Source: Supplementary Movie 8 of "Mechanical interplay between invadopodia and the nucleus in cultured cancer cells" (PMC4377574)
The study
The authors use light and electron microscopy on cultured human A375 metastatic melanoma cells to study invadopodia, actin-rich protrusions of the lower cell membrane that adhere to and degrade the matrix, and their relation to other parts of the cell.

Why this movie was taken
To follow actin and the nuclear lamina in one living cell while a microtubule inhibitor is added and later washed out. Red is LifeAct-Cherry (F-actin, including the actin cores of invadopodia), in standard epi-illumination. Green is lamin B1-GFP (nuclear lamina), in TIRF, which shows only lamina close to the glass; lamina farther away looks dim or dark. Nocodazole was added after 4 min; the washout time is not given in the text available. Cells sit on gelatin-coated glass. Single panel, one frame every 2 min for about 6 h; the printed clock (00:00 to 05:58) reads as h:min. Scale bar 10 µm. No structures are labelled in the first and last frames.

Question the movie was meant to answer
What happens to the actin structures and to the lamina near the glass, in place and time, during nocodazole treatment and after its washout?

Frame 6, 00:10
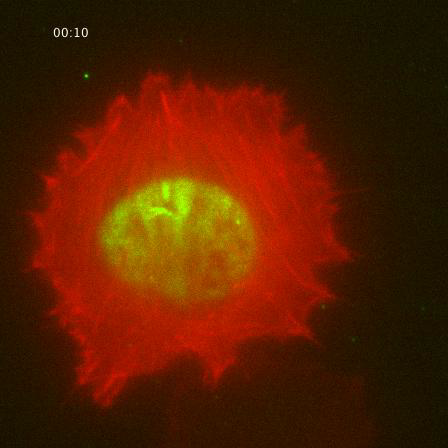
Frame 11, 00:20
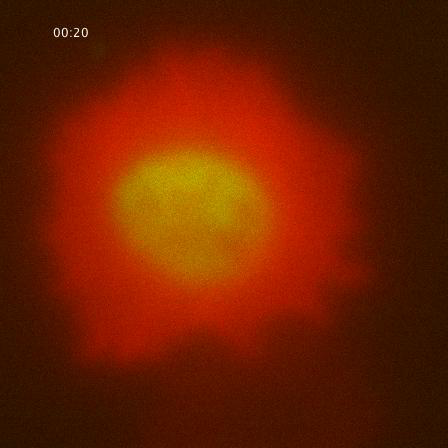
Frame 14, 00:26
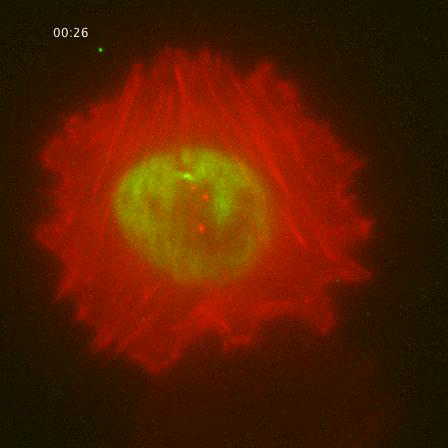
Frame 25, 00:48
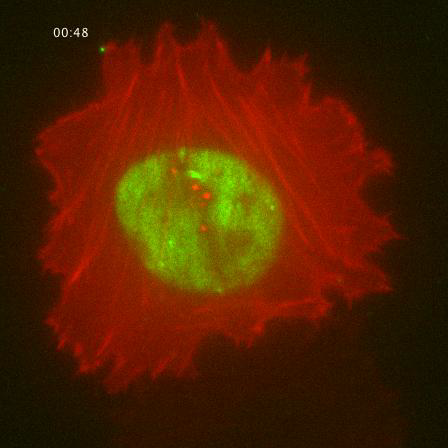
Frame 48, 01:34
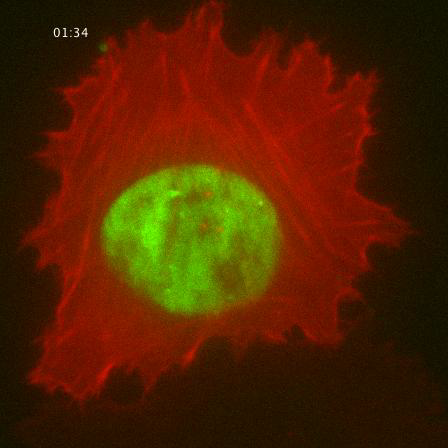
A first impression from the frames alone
A lamina fold formed over former core sites may persist for almost six hours as a nuclear scar. The streak is new at 00:06 and clear at 00:10. Relative to the glass particle it lies over or beside the upper cores that have just vanished, and a second bright tick lies near another early focus. The fold then travels with the nucleus. The notes called the streak at 05:52-05:58 a possible new fold. Its position and orientation, however, can be followed plausibly from 04:46 through 05:06, 05:16, 05:36 and 05:46, turning from horizontal to steeply oblique in the same sense as the rim spot rotates. It could therefore be the original fold carried round. Envelope lifted by cores would have excess area when they collapse, and that area could buckle into a lasting fold (inference).

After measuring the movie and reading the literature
A nuclear lamina mark persists nearly six hours
In one melanoma cell (1 of 1 filmed this long), a small bright streak in the nuclear shell, first clear minutes after nocodazole was added, stayed on the nucleus for almost six hours and turned with it, but nothing shows that the collapse of the actin protrusions beneath the nucleus made it.

What could not be tested comes first: there is no depth information, no untreated live-lamin control was opened, and the actin cores cannot be read in the frames where they vanish. So this report establishes a lasting mark in one nucleus, not a fold and not its cause.

The mark itself is real. A short bright lamin B1 line is clear within minutes of nocodazole and remains on the nucleus until the end, nearly six hours later, fading only in frames 163-167 while that flank is dim in TIRF. Averaging those frames leaves a weak signal on its path, at the 98th percentile of offset positions. Rotation shows it is one object. A separate rim spot turns 54 degrees late in the movie; the streak's position turns 54 and its axis 48. Using only the rim spot and an early calibration, the late position was forecast to about 1 um, and the brightest nearby feature was the streak in 20 of 23 frames (19 of 23 with another calibration). The last eight frames rest on visual continuity.

The proposed cause is weak. In the glass frame, validated by cores returning to their sites within 1-2 pixels, the streak at frames 5-10 lies under a micron from a former core. But the nucleus slid about 3 um between frames 2 and 4. In the nucleus's own coordinates the streak had been about 3 um from that core, with only one weak core nearer. The second early tick predates the drug. Movie 7, the only other nocodazole movie, has no such lasting streak. Fig. 6f shows, in another cell, bright lamin marks beside the indentations before nocodazole acts and a similar one afterwards, so such marks need no collapse. Only the SU6656 stills, one cell, lean the reader's way. A pre-existing crease or aggregate made visible, or one sharpened by sliding and contraction, is more likely than a scar of core collapse.

The paper reports that indentations flatten with a 340 s timescale. In what I read it never mentions a residual mark, though Supplementary Fig. 6 displays this one. Lamina wrinkles, their variable lifetime and excess lamina area are known; dents round microposts are transient. What remains new is modest: one nucleus-fixed lamina mark followed for six hours through a large rotation. Deciding its cause needs many cells imaged before and after core loss in nuclear coordinates, with depth.

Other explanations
Causes, summing to about 1. (a) Pre-existing crease or aggregate made visible: about 0.45. For: Fig. 6f shows bright lamin marks beside indentations before core loss and 6g a similar one after; the neighbouring tick here is pre-drug. Against: the predicted site was partly lit in frames 1-2 (mean 74-76, background 22) with nothing distinctive. (b) Crease from whole-nucleus sliding and cell contraction, unrelated to core collapse: about 0.35. For: about 3 um slide and contraction by frame 4; wrinkling with nuclear shape change is established (PMC13650492). Against: closeness to cores in glass coordinates. (c) Excess area from collapsing indentations, the reader's reading, including a groove ploughed by cores: about 0.2. For: timing, glass-frame closeness, Fig. 5B stills. Against: about 3 um away in nuclear coordinates, absent in Movie 7, Fig. 6f. Separately, old streak lost and a new late one formed: about 0.05, contradicted by a check. Focus, display, bleaching or debris: about 0.01, as it turns with the nucleus and not with the glass particle.

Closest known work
Nearest, opened: PMC13650492: live lamin B1 wrinkles in epithelial cells; transient in sparse cells, longer-lived when crowded; induced by F-actin loss and rounding, not by nocodazole for 30 min; excess-area model. Same: lamina wrinkles of variable lifetime. Left as new: one nucleus-fixed mark followed for 5.9 h through about 54 deg of rotation in a cell with invadopodia. Opened: PMC8730821, PMC10308086: excess lamina area stored in folds, shapes not relaxing on unloading, but folds vanish on spreading. Opened: PMC9376816: dents round microposts are transient. Source PMC4377574 (opened): indentations flatten. PMC7577492: abstract only, plastic deformation and kinked nuclear membrane in confinement.

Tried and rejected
Two automatic trackers failed at the large nuclear move near frame 70; a check returned no output and was rerun as 41. Rim-spot values in frames 71-127 are not used. Rejected: the early second tick as a new core-linked mark (it predates the drug); the late streak as a new fold. Movie 7, same filter scaled: no outstanding peak that stays at core sites (highest interior contrast 0.28-0.49, wandering between places). Measurements against the reader's cause: 3 um offset in nuclear coordinates, pre-drug tick, Movie 7, Fig. 6f.

